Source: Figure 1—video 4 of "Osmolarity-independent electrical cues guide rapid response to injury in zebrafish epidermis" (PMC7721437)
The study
The authors wound the tailfin skin of living, anaesthetised zebrafish larvae, film the basal layer of the two-layered epidermis, and test which physical cues from the surroundings cells might use to detect an injury.

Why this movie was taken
It is part of the basic description of their laceration wound, in which a fine glass needle impales the tail dorsal and ventral to the end of the notochord and is dragged posteriorly, tearing the fin. One larva, 3 days post fertilization, carries a basal-cell Gal4 driver and was injected with a UAS:GCaMP6f-P2A-nls-dTomato plasmid, so only some basal cells are labelled. GCaMP6f is brighter when calcium rises; nuclear dTomato does not respond to calcium and reports expression level. Maximum-intensity confocal projections. Four panels of the same recording: GCaMP at original brightness (top left), saturated to show dim cells (top right), gamma 0.5 (bottom left), and nls-dTomato (bottom right). The clock gives minutes post wounding (mpw), from -2.75 to 20.00; negative times are before wounding. Scale bar 100 µm.

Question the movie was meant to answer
Does calcium in basal skin cells change after laceration and, if so, when, where and for how long?

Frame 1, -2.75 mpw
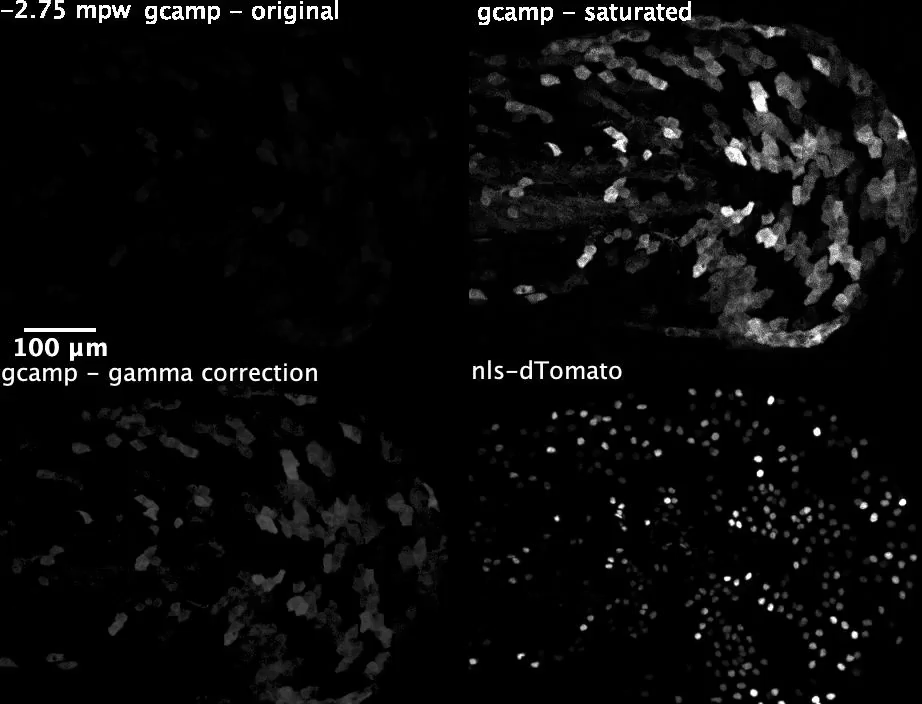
The tail fin of this larva is covered by a two-layered epidermis: a superficial sheet facing the water and, beneath it, basal cells attached to the basement membrane. These basal cells are the ones reporting here. In animal cells generally, pumps in the plasma membrane and ER keep cytosolic calcium near 100 nM, far below the level outside, so torn membranes or opened channels can produce a rapid rise. The skin also separates salty interstitial fluid from dilute fresh water, so a tear would change the osmotic as well as the mechanical surroundings of these cells. The experiment asks whether laceration raises calcium, how far from the tear, and for how long.

Almost three minutes before wounding, the basal layer is intact and at rest. GCaMP is almost invisible at original brightness, and only the saturated panel reveals polygonal cells in clusters out to a smooth, unbroken fin margin. Many of the brighter cells, such as those beside the notochord tip, also have bright dTomato nuclei, so much of the variation probably reflects plasmid dose rather than calcium. One frame cannot exclude occasional spontaneous transients. Dark gaps are probably mostly unlabelled skin, since expression is mosaic, so calcium there goes unreported.

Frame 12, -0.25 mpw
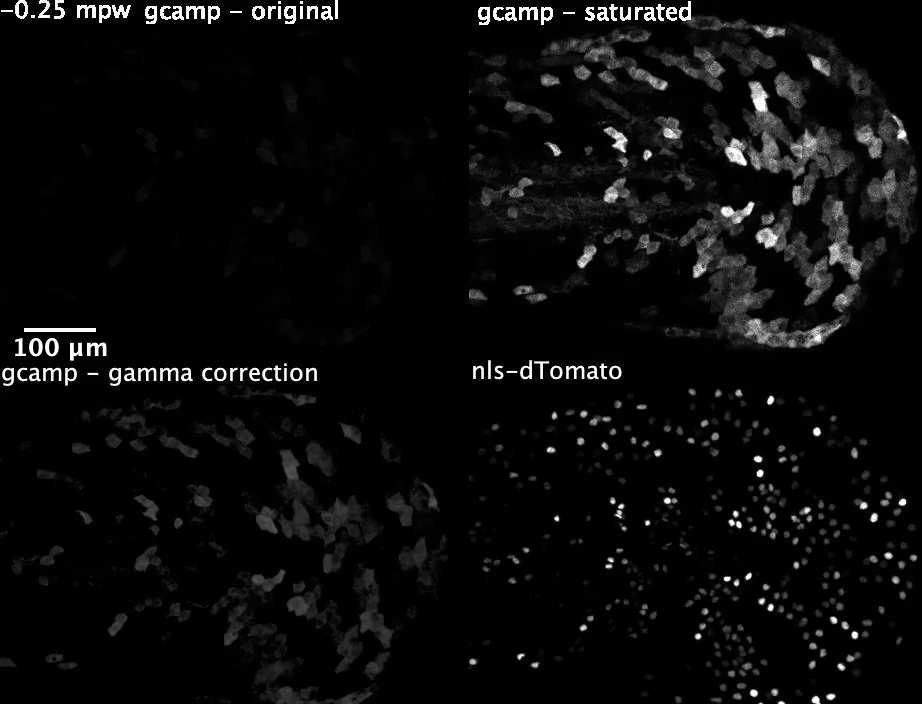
The basal cells hold calcium at a steady resting level through the last two and a half minutes before wounding. The same cells stay bright or dim in the saturated GCaMP panel, with no clear flash in any one cell and no wave passing between neighbours. This fits pumps balancing a small leak of calcium into the cytosol. It also strengthens the earlier reading that cell-to-cell differences mostly reflect plasmid dose, because calcium transients would come and go, although a stable difference in resting calcium remains possible for some cells.

The sheet is mechanically quiet too: cell outlines and dTomato nuclei keep their positions, so the labelled basal cells are not migrating. Anaesthesia, mounting and laser light therefore cause no obvious response by themselves over this period. Spikes lasting only a few seconds could fall between scans, but a sustained or tissue-wide rise after the tear would stand out against this baseline.

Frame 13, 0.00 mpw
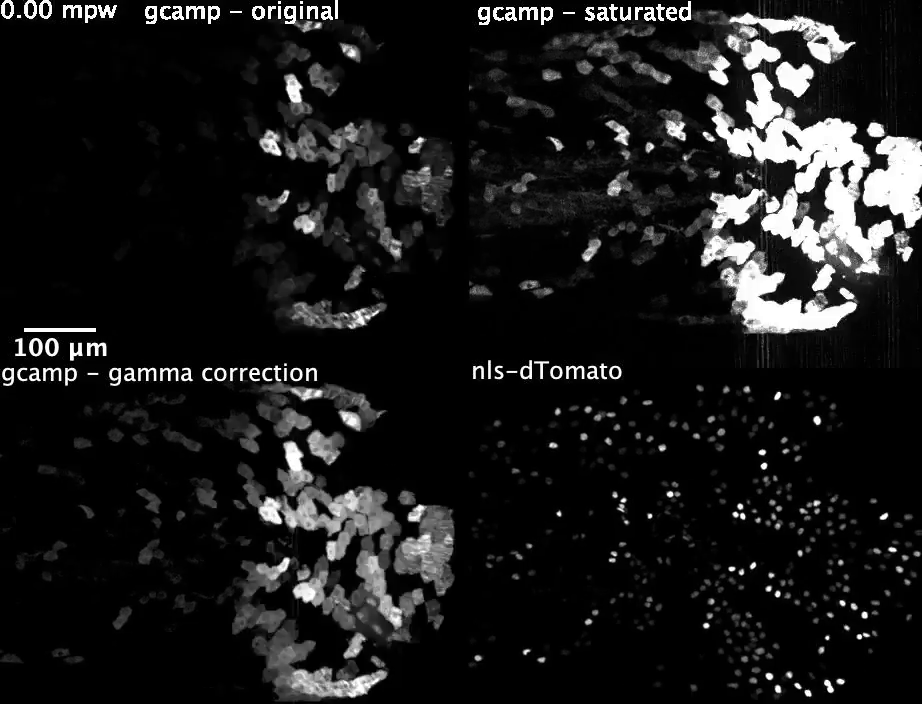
Laceration raises calcium sharply in basal cells across the posterior fin within one 15-second interval. The tear has opened gaps in the dorsal and ventral fin, leaving a central flap and two edge remnants. GCaMP now shows in these cells even at original brightness, while their dTomato nuclei shift position but do not brighten similarly, so tissue bunching or refocusing cannot explain the jump.

The response is not confined to cut cells: intact-looking cells deep in the central flap, tens of micrometres from either gap, have also responded. Membrane rupture alone therefore seems insufficient. Stretch-activated channels, osmotic swelling, ATP released from damaged cells or gap-junction signalling could contribute, and one frame cannot separate them. Cells further anterior, over the trunk, remain near baseline, with intermediate cells between; this may be a wave still spreading or the limit of the stimulus.

Gaps between labelled cells stay dark even now, supporting mosaic expression.

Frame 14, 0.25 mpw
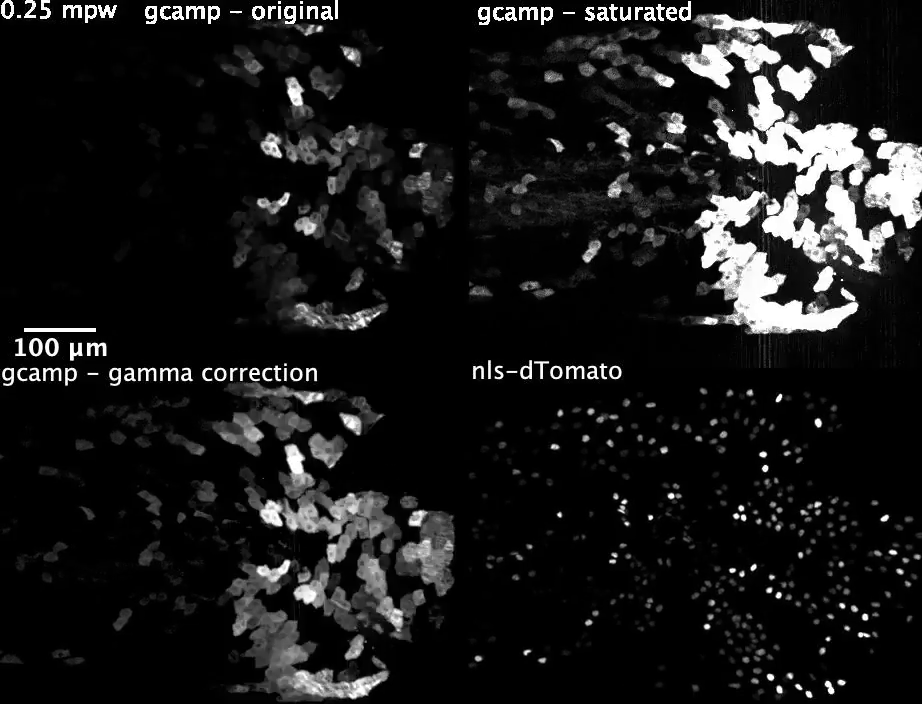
The calcium response spreads anteriorly into basal cells that were dim or intermediate just after the tear. In both the dorsal and ventral fin, cells along the anterior border of the response have brightened, including a thin line of cells along the ventral margin, so at least part of that border was a moving front. It gains tens of micrometres in 15 seconds, a few micrometres per second. Spread at this speed, after the main tear, fits a relayed or diffusing signal such as ATP or gap-junction messengers, though delayed swelling or tissue recoil could also contribute. Most cells over the trunk remain near baseline.

Meanwhile some posterior cells, notably at the central flap's tip and ventral edge, have dimmed, some enough for their dark nuclei to show again in the saturated panel. Calcium clearance probably begins there, although loss of GCaMP from damaged cells or a focus shift could contribute. Most fin cells stay high.

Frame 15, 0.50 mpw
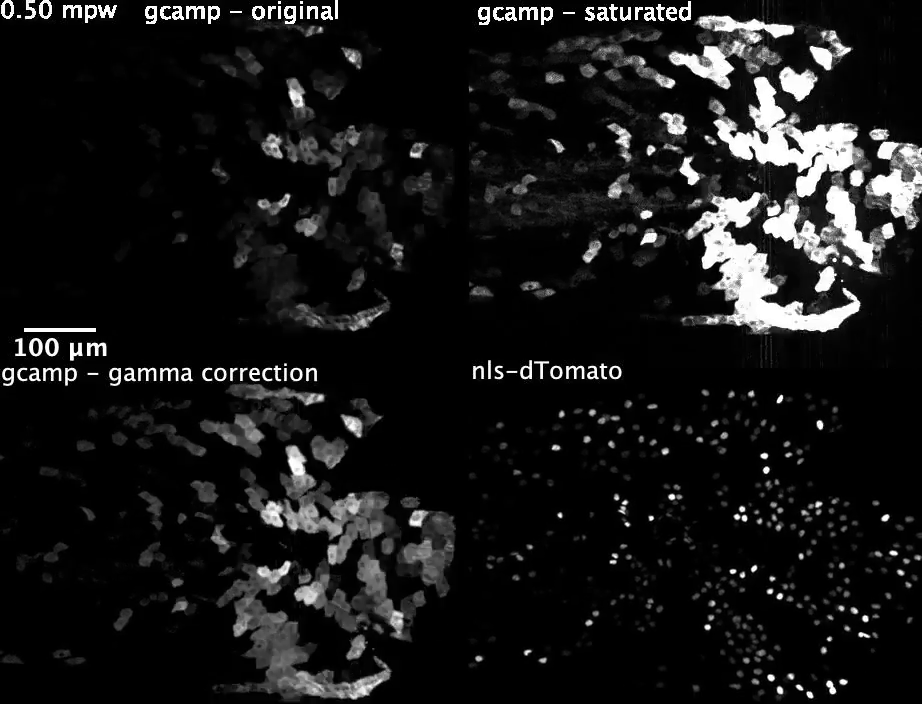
Calcium is now falling across much of the fin while its rise keeps travelling anteriorly. Basal cells at the central flap's tip, along the dorsal edge remnant and in the ventral fin have dimmed at original brightness, and dark nuclei reappear in more of them. Their dTomato nuclei look unchanged, which weakens the focus-shift explanation and favours calcium clearance, probably by membrane and ER pumps as influx or release wanes. Most of these cells still exceed baseline several-fold, so recovery is partial and uneven.

The front of responding cells has gained roughly another 20–30 µm in 15 seconds, so it has not slowed appreciably, but it is getting weaker and patchier. A few cells near the notochord's posterior end have switched on sharply, others there have risen only slightly, and dim neighbours lie right beside some of the new responders. The ventral-margin line has also brightened slightly farther anteriorly. A spreading signal that declines with distance and crosses threshold first in sensitive cells could produce this, as could delayed local strain. Farther anterior, trunk cells remain near baseline.

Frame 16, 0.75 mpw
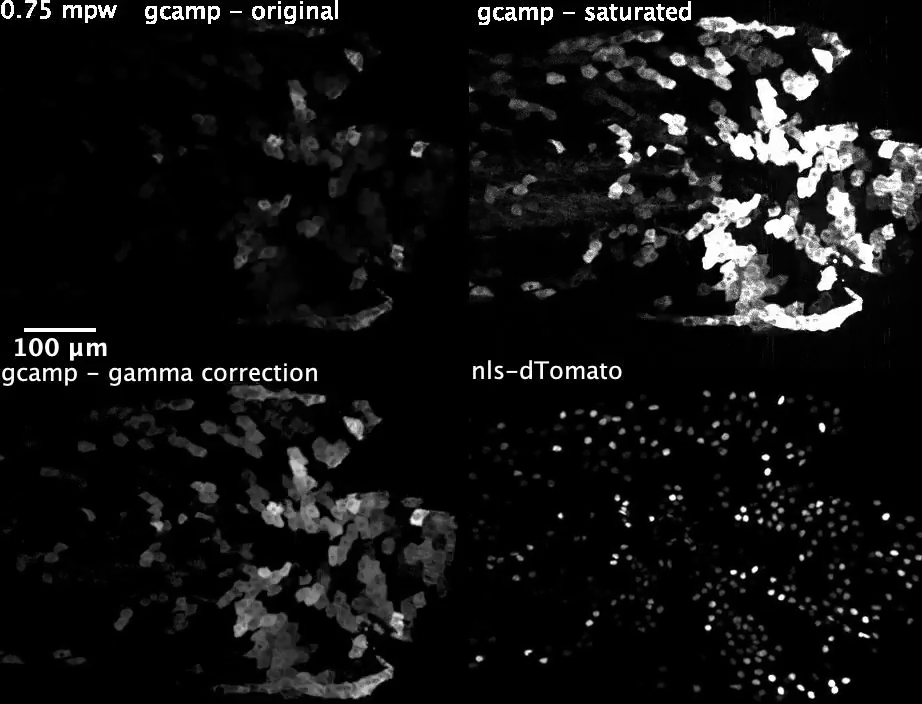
Basal cells are now lowering calcium across most of the fin, but not in step. The sharpest fall is in the ventral fin, where a whole patch of neighbouring cells dims enough for dark nuclei to show in the saturated panel. Its dTomato nuclei are unchanged, which again favours clearance over loss of focus or cells.

The isolated responders near the notochord's posterior end that flashed at 0.50 mpw have already dropped close to their neighbours' level. These far cells therefore made brief pulses, roughly 15–30 seconds long, as expected if a weak signal triggers a short release from stores. Cells nearer the tear stay high longer, notably at the flap's corners and along the ventral remnant, perhaps because influx, swelling or damage continues there; higher GCaMP expression could also contribute.

Meanwhile the rise continues to creep anteriorly over the posterior trunk, still at 1–2 µm per second. Nearly half of the labelled cells just anterior to the notochord's end are now at least half again above baseline, far below the roughly tenfold rise of the posterior fin. A messenger that spreads by diffusion or relay while being diluted or broken down would give this slow, fading front; the more anterior trunk is still quiet.

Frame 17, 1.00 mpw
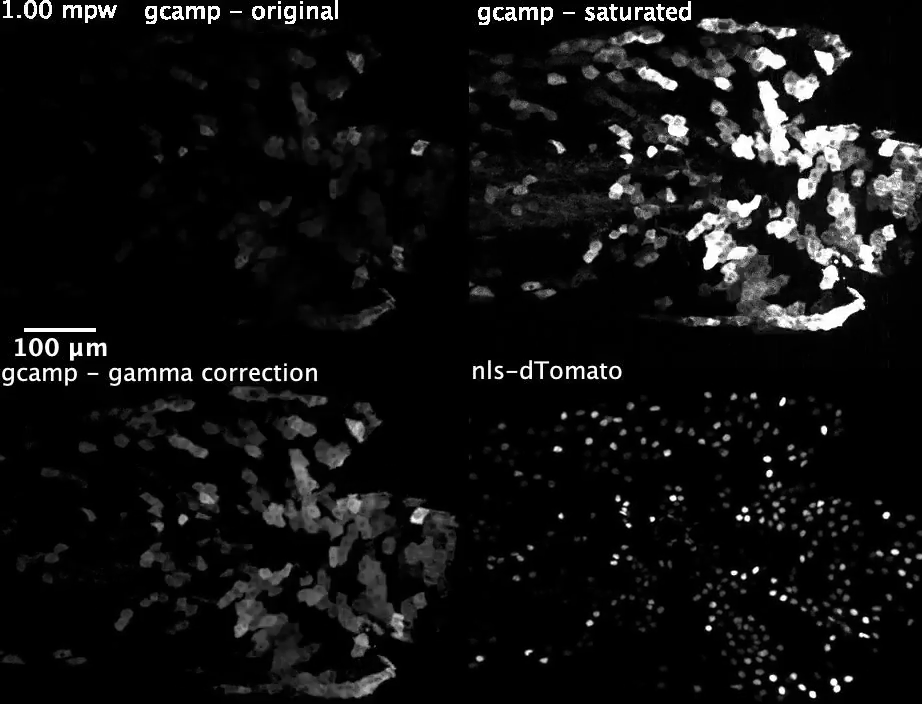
Calcium clears across the fin while the response moves on over the posterior trunk, and the basal sheet begins to move. Cells in the central flap, just anterior to it and in the ventral fin have dimmed further, and more dark nuclei show in the saturated panel. Their dTomato nuclei stay bright, so these cells are probably intact and pumping calcium back out or into the ER. Cells bordering the tear, at the flap's corners and along the torn ends of the remnants, are slower to clear; continuing influx, swelling or strain could explain this.

Anterior cells respond late but in order: the front has travelled about 100 µm anterior to where it stood just after the tear, and some 60% of labelled cells in the band it has just crossed have brightened, on average only about twofold. In the anterior dorsal fin an elongated cell group also switches on.

Dorsal-fin nuclei now shift together toward the tear, by about 2 µm relative to the trunk in 15 seconds. In the same study's actin recordings, basal cells crawl toward wounds behind a broad lamellipodium, so this is probably the start of migration, although tissue recoil can add to it. It begins while calcium is still above baseline.

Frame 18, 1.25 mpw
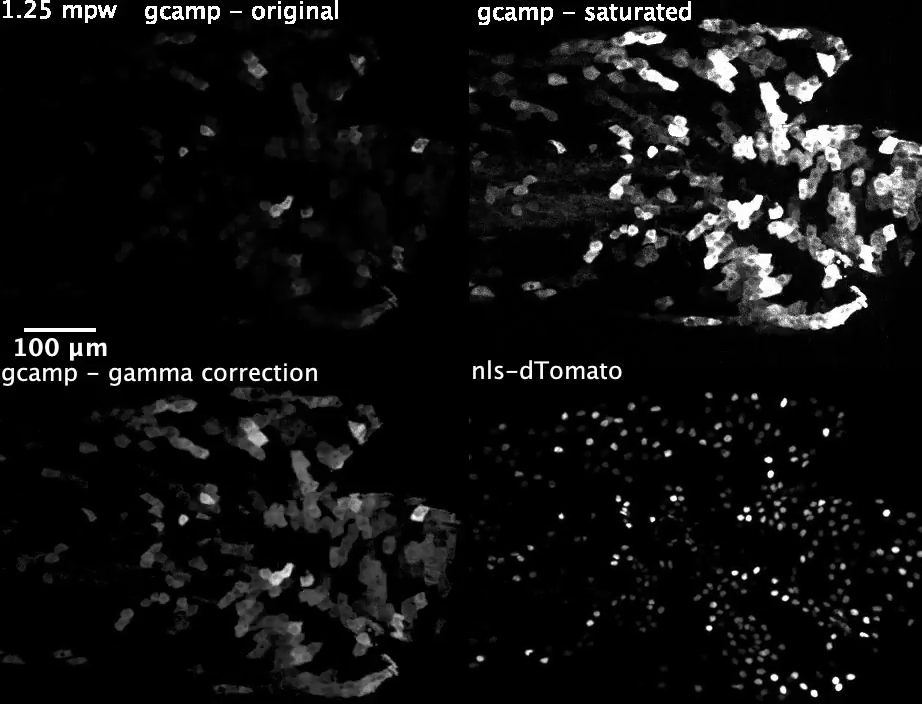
Individual basal cells are firing new calcium rises while most of the fin keeps clearing. Within the ventral patch that dimmed by 0.75 mpw, several neighbouring cells brighten again, while others beside them stay much dimmer. A cluster just ventral to the fin's midline and a small group in the dorsal fin also jump, becoming some of the brightest cells at original brightness. Their dTomato nuclei do not change to match, so this is a calcium rise and not movement or refocusing.

The ventral cells show that clearance does not leave a cell unresponsive: within about 30 seconds they can rise again. Repeated release from ER stores, driven by lingering ATP or IP3, probably explains this; in cut larval fins, blocking the ER calcium pump with thapsigargin abolishes such oscillations [PMC8032883]. Renewed influx is still possible.

Cells over the posterior trunk meanwhile reach their modest peak, a little over twice baseline, just as the flap and the ventral remnant dim further. The strongest signals therefore no longer track distance from the tear. Basal nuclei in the dorsal and ventral fin keep sliding toward the tear at about 7 µm per minute.

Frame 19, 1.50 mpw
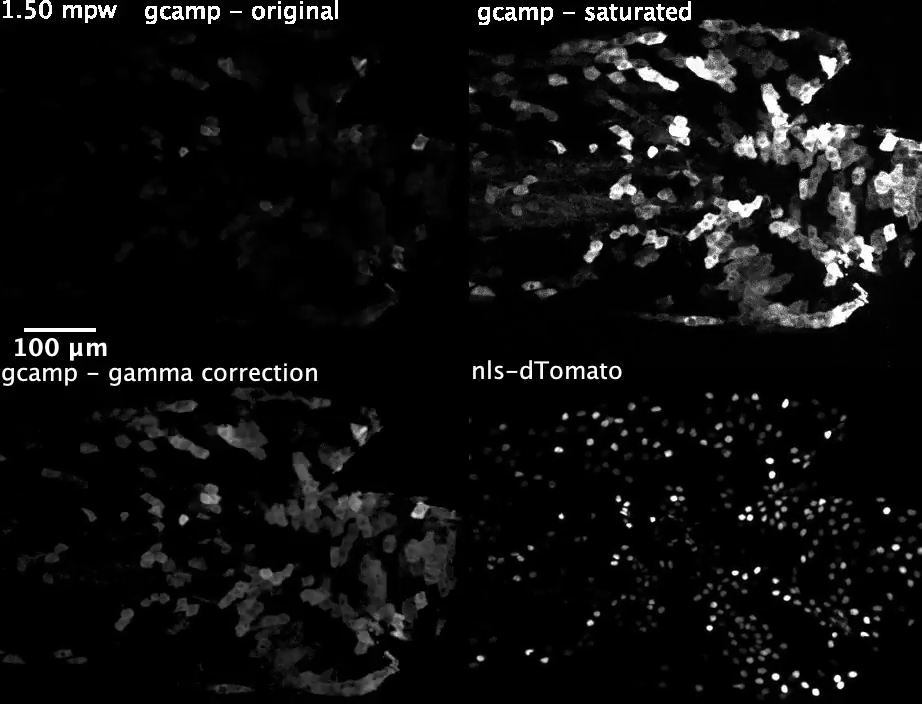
The second round of calcium rises proves to be brief pulses, already ending in many of the basal cells that fired 15 seconds ago. The ventral-patch cells that re-fired by 1.25 mpw have dropped to near their dimmer neighbours, and most of the bright cluster just ventral to the midline has faded. Their dTomato nuclei remain, so these cells have probably cleared calcium and not burst. Falls this quick resemble the earlier far-field pulses and favour short release from ER stores over sustained influx through damaged membrane.

Activity also shifts between neighbours. In the dorsal fin group, the brightest cell dims while cells just anterior to it brighten, and near the notochord's end another cell brightens beside an earlier responder. This suggests short-range relay, perhaps by ATP or gap-junction messengers, although independent delayed firing is possible.

At the flap's ventral corner, a few cells beside the tear brighten while others stay high, so calcium entry or local signalling probably continues there.

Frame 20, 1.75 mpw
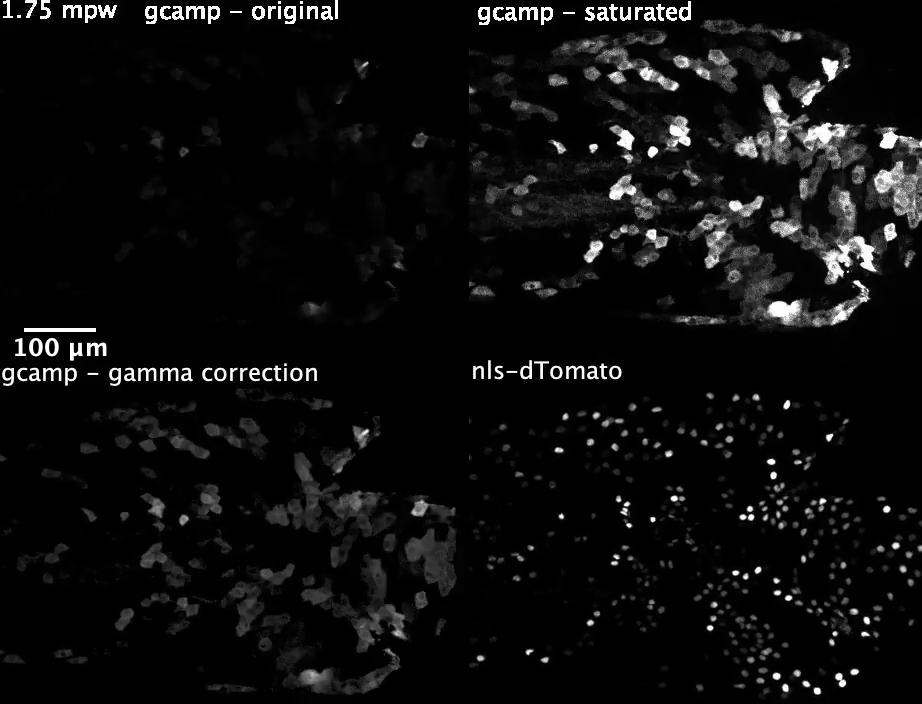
Calcium pulses keep appearing in single basal cells or small groups while the fin as a whole continues to clear. The clearest new pulse is in the ventral remnant: two or three adjoining cells near the margin, roughly 100 µm anterior to its torn end, jump from dim to among the brightest at original brightness. Their dTomato nuclei do not change to match, and cells nearer the torn end stay level or dim. A fresh signal sweeping in from the tear therefore looks unlikely; delayed store release triggered by lingering ATP or IP3 is more probable, with local channel opening an alternative. The dorsal fin group has dropped sharply, so those pulses were brief too.

Over the trunk the weak response is still advancing. It now reaches about 150 µm anterior to its starting border, and over 40% of labelled cells there are above baseline. Its average speed, about 1.3 µm per second, is slower than the 7 µm per second gap-junction wave of wounded Drosophila epidermis [PMC3629559].

Basal cells are also converging on the tear: dorsal-fin nuclei have moved about 10 µm ventrally and posteriorly relative to the trunk, and cells at the dorsal gap's inner end become narrow and point into it. Crawling, helped by recoil, probably drives this.

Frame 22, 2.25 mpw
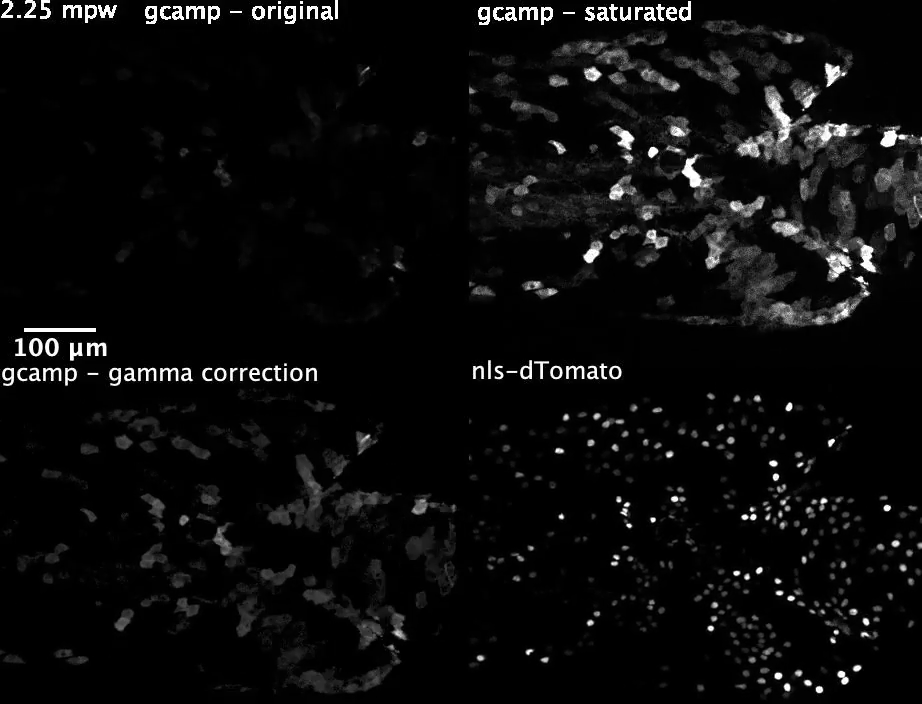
Most of the fin has now cleared its calcium, while basal cells near the notochord's posterior end fire a new, locally organised pulse. At 2.00 mpw, thin cells that had been dim brighten together as a ring around an unlabelled area roughly 40 µm across. By 2.25 mpw most of the ring has faded, while cells on its posterior side have brightened to among the strongest at original brightness. Narrow, curved dTomato nuclei already outlined this gap before wounding and do not move, so this is calcium signalling in cells wrapped around a standing structure. It is most likely a lateral-line neuromast, which appears as a dark opening in the basal layer in the study's other recordings, though no marker proves it; an extruding cell is unlikely. A shared local source such as ATP, then relay to posterior neighbours, could explain the order.

The ventral-remnant pulse has largely ended within 15–30 seconds, supporting brief store release. In the flap the typical cell is back at, or slightly below, its pre-wound GCaMP level, and only a few cells beside the tear stay high. Movement outlasts the calcium rise: dorsal-fin nuclei advance another 3 µm toward the gap in half a minute.

